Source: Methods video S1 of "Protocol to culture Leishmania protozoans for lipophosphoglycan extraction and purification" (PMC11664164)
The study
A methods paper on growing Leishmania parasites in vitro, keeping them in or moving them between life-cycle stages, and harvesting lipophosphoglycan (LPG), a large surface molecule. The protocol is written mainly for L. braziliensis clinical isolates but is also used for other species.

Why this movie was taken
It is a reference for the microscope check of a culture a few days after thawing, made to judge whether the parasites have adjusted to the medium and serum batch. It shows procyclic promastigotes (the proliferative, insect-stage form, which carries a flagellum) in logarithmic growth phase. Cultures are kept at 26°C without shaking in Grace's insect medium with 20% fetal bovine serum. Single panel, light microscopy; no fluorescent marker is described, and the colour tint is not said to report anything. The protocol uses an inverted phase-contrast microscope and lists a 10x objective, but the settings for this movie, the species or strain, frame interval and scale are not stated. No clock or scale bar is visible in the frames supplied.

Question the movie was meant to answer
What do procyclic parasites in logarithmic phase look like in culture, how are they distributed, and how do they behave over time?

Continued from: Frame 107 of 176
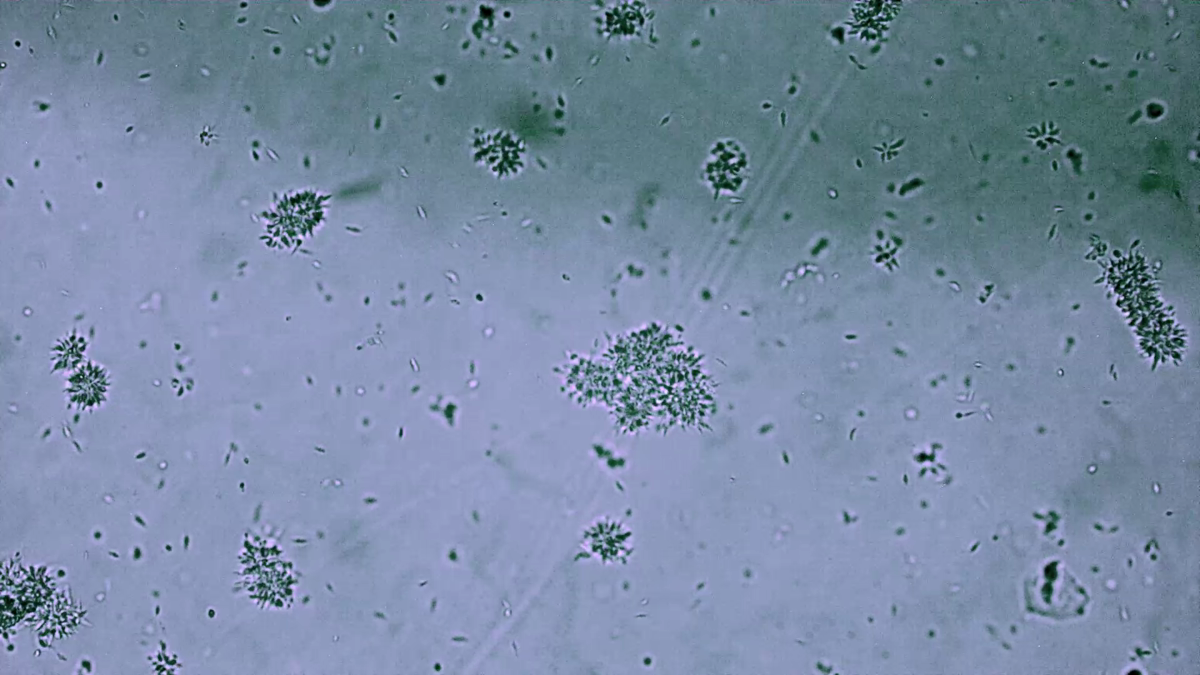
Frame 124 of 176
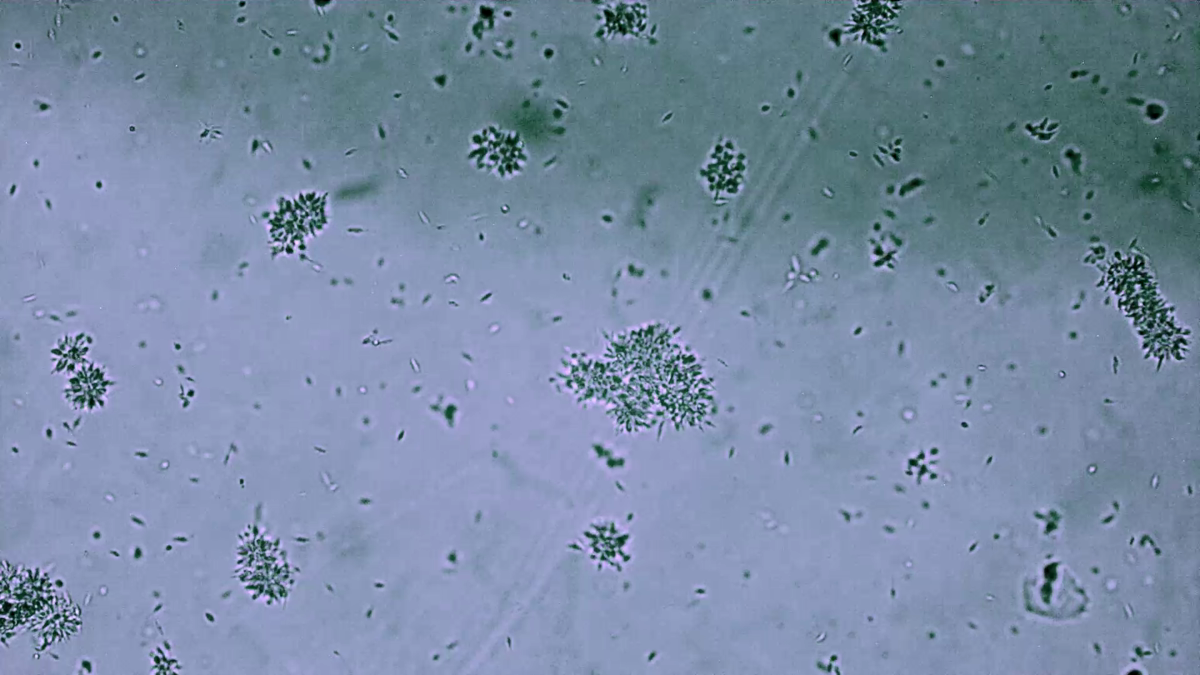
The small groups now show most directly that their promastigotes share an anchor. The loose, out-of-focus arc between the largest group and the upper-right stars draws together until about four slender bodies radiate from one point. The irregular star at lower right likewise regains a compact radial shape. Both looser arrangements were therefore probably tethered cells swinging apart, not dispersal.

The upper-right group with the file reverses, its cells spreading again into a looser upright arrangement, so its clean radial form at frame 107 was only one phase of its cycle. The small star left of the largest group stretches into a line around a central body, then shortens into an asymmetric knot.

Rosettes also move as whole units. The small group beside the far-left pair slips away from two cells above it that stay put, so its members travel together on their shared attachment. The elongated rosette has turned by about 17 degrees since the start, and the blurred cluster at its upper end moves with that end. Unbalanced flagellar pulls are the likely cause. Several singles swim freely in arcs, others stay still, and no division is visible.

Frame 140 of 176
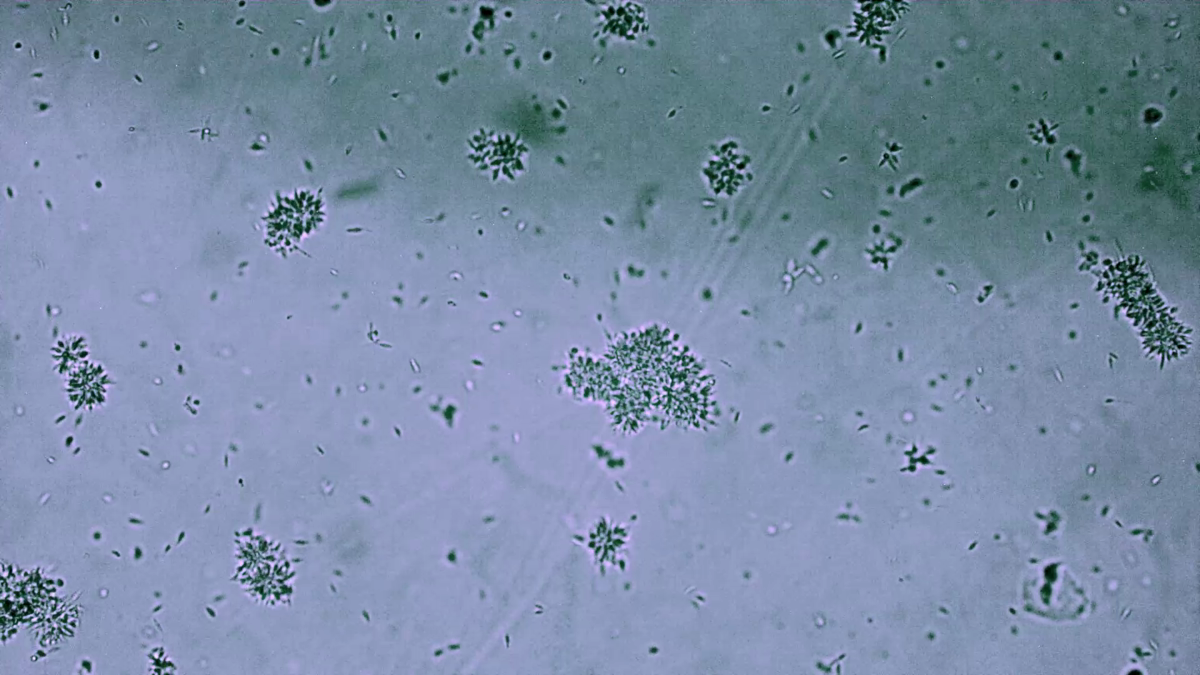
The tethered promastigotes complete another round of regrouping. The former upright group at upper right stays loose at first, then its lower cells swing into a star and hold it to the end, a few others remaining above. That second return to a radial form makes a lasting shared anchor still more likely. The star at lower right flattens into an irregular group, then tightens into short arms meeting at a centre, while the far upper-right star swings from flat to tall.

In the largest group, the left lobe draws in its pointed outer end and rounds up, probably as its outer cells swing closer to their own attachment centre. Midway, fine straight projections appear at the upper end of the elongated rosette, which keeps turning slowly. They may be slender bodies turned edge-on or outward-pointing flagella; if flagella, not every cell is anchored by its flagellar tip.

Free swimmers are plain here: a minority of singles trace arcs several body lengths long, and some curve round the lower-right star without visibly joining it. The rest travel little. The small group beside the far-left pair keeps moving away from its former neighbours, and no division is visible.

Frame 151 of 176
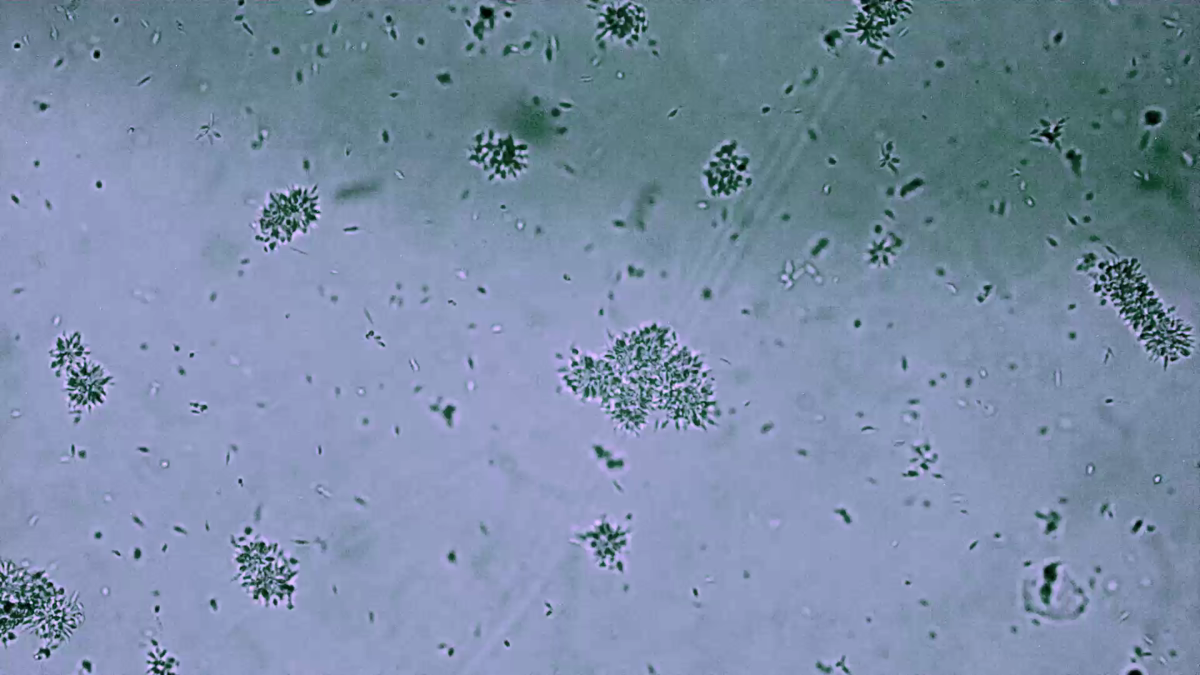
A promastigote comes away from the small star left of the largest group. At first a slender cell points outward from the knot as one of its arms; then its near end draws back and a narrow gap opens, while the other cells form a slanting file on the opposite side. It may be leaving or swinging on a long flagellum that is not resolved.

Neighbouring rosettes are again out of step. The star at lower right, which had just tightened, opens until its short bodies stand apart around a clear middle. Because it has loosened and regrouped before, its cells are probably swinging or tilting on a shared attachment. The former upright group at upper right becomes a clearer radial star, and the far upper-left group opens from a flat row into a star.

The mid-sized rosette at upper left shifts away from a slender body beside its lower edge, which stays almost still. That body was probably a neighbour rather than a firmly attached member, but a detachment cannot be excluded. The largest rosette stays put, the elongated one keeps turning, and a minority of singles swim freely. No division is visible.

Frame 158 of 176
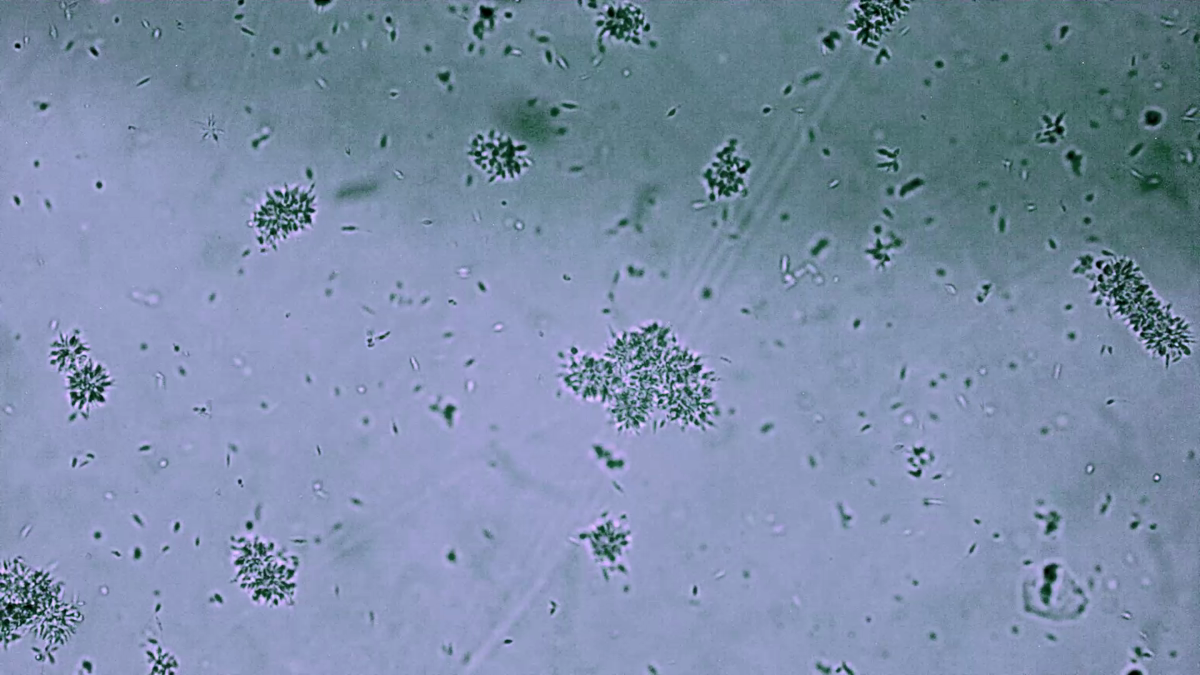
The tethered promastigotes keep pivoting on their anchors, most clearly in the small star left of the largest group. Its short file, which first slants downward from the knot, swings level and then upward while the knot moves little, as expected if beating flagella turn cells about a fixed attachment. The slender cell above, which had just parted from the knot, does not follow this sweep and its gap widens, so it is probably detached rather than swinging with the group.

The opened star at lower right gathers its cells back into a compact ring, supporting reversible swinging over dispersal. At upper right, the star that had formed from the upright file loosens and its upper neighbour swings into a flat, sideways tuft, while the far upper-right star draws in and stands taller.

The slender body beside the upper-left rosette disappears early on; it may have swum off or changed depth, so it was probably not stuck down. That rosette itself keeps creeping away from its old place. The largest rosette holds position, some singles swim along curved paths, and no division is visible.

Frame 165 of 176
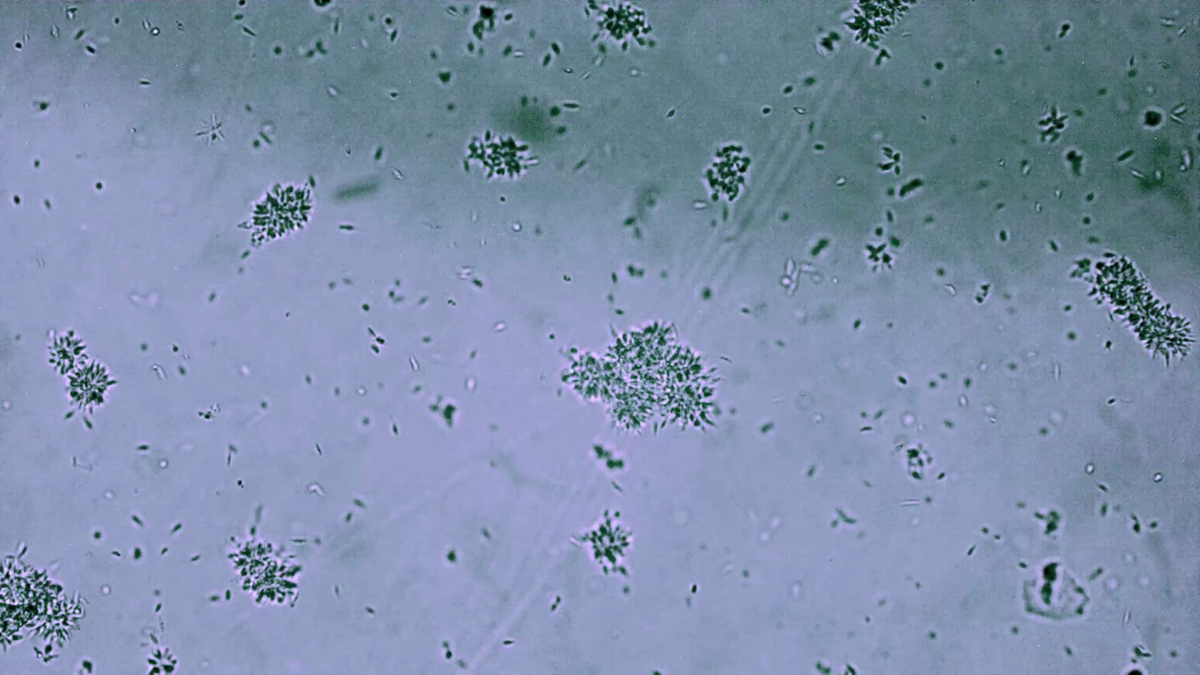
The promastigotes in the small star left of the largest group keep wheeling about their anchor. The arm that had swung upward continues the same way, through vertical to the opposite side, while the knot stays in place. A sweep in one direction suggests that beating flagella pivot these cells, since random jostling would more likely make the arm waver. The slender cell that parted from this star shortens and darkens, probably tipping toward end-on, and remains apart; it moves independently of the arm, so it is alive and most likely no longer tethered.

Other small groups tighten. The upper-right group that had loosened returns to a neat cross-like star, its upper neighbour opens from a flat tuft into a compact star, and the out-of-focus group to its lower left draws its spread bodies toward one centre again. The lower-right ring narrows into an upright cluster.

Two mid-sized rosettes also reshape: the upper-left one tapers at its lower edge and the one to its right flattens, probably as outer cells swing. The largest rosette holds position while the elongated one is still turning slowly. A few singles swim freely, and no division is visible.

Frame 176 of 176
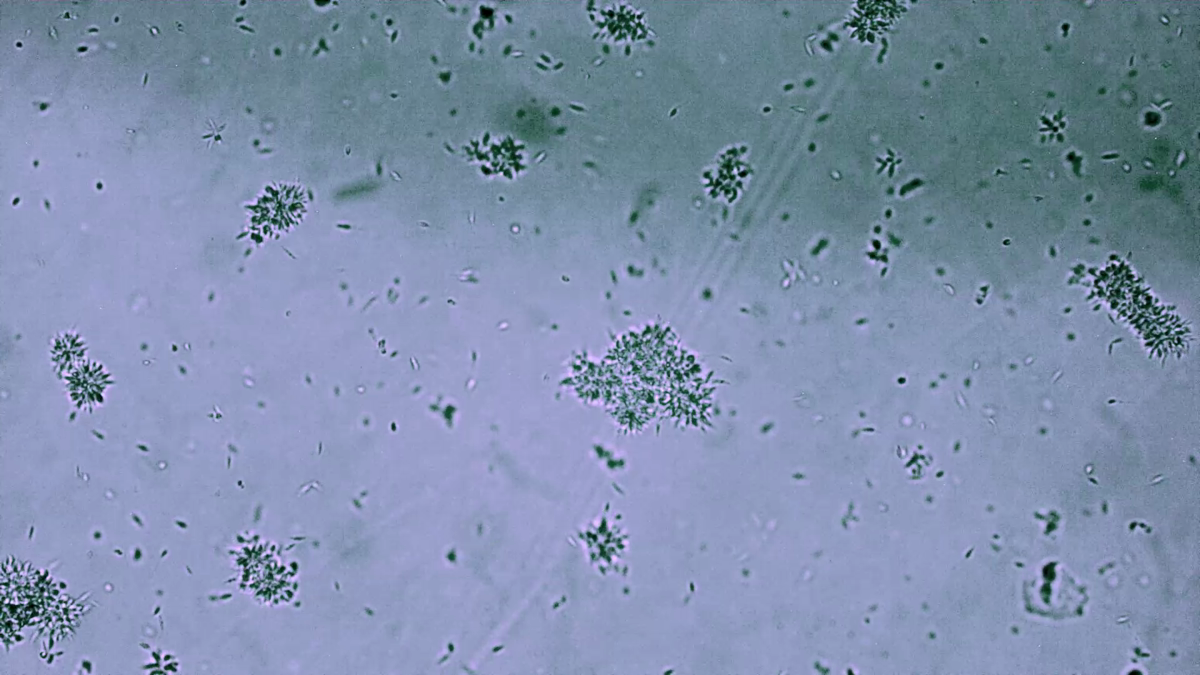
The tethered promastigotes are still cycling through shapes as the movie ends. In the small star left of the largest group, the splayed cells fold into a compact knot, then draw out into a short, irregular file, so the one-way sweep was not sustained. Traffic around this star continues: the cell that parted from it is now more than two body lengths away, while a swimmer arriving along a long, gently curved path comes to lie within about a body length of the knot. Whether it attaches is not seen. The cross at upper right loosens into an upright file, while the lower-right cluster becomes a more radial star.

A slender cell appears late below the upper-left rosette, near where one vanished earlier. It may be the same cell returning through depth or another swimmer.

Overall, the movie shows a live population of still singles, a minority of free swimmers, and durable, flexible rosettes. A few cells reach rosettes and a few leave them, and some rosettes drift or turn as units, probably driven by flagellar beating. Active movement fits a healthy log-phase culture, but without visible division the frames cannot establish growth rate.

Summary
Leishmania promastigotes live here as dispersed singles and as rosettes whose bodies radiate around a shared, flexible attachment. Flagellar beating probably drives the movement, although flagella are rarely resolved. Small rosettes repeatedly splay, bunch and stretch, out of step with their neighbours (frames 7–176). The largest group keeps its place, and gaps between its lobes sharpen by frame 45, suggesting several anchors.

Two further behaviours stand out over the whole movie. Free swimming is plain: roughly a tenth of the cells tracked for 15 frames move more than about two-thirds of a body length, and the fastest travel many body lengths along arcs and loops, while most singles hardly move. Rosettes also move as units: the elongated one turns steadily by about 27 degrees, the upper-left and lower-left ones shift by one to two body lengths, and two small groups by nearly three. A few cells reach groups (frames 27–46) or leave them (frames 66–84 and 140–176). No division is seen.

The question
Largely answered for distribution and behaviour: slender to oval singles across the field, with rosettes from a few cells to large, lobed groups; small rosettes change shape while larger ones persist, some turning or drifting, and a motile minority swims between them. This fits an active, adapted culture. The companion stationary-phase movie shows a far denser field of mainly single cells with only some radial groups, which agrees with rosettes being more prominent in log phase. Log phase itself comes from the background: without division, a count or a time scale, growth rate cannot be established. Nor can resting, stuck and dead singles be separated, or procyclic identity confirmed.

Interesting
1. Rosettes exchange cells with the swimming population. A swimmer merges with the small group beside the far-left pair (frames 27–46); a pale cell leaves the elongated rosette and meets a single (66–94); an arm of the small star left of the largest group parts from it (140–176). Others hover or pass without joining. Confidence is high for approach and separation, low to moderate for true attachment or release, because flagella and depth are unresolved. Test: label two populations differently, label flagella, and track in three dimensions.

2. Rosettes move as units in different directions while the largest group stays put, so bulk flow fits poorly; unbalanced flagellar pulls could cause it. The blurred cluster at the upper end of the elongated rosette travels with that end at about a body length, so the two may already be linked rather than newly merging. Confidence is high for movement, moderate for cause. Test: passive beads, then immobilised flagella.

3. The attachment is flexible and durable, yet not permanent for every cell. It could be flagellar adhesion, entanglement or serum-mediated linking; in cultured haptomonad-like cells, flagellar adhesion to surfaces needs calcium (PMC10195081). Confidence is low for mechanism. Test: vary calcium, compare LPG-deficient cells with complemented controls, and use immunoglobulin-depleted serum.

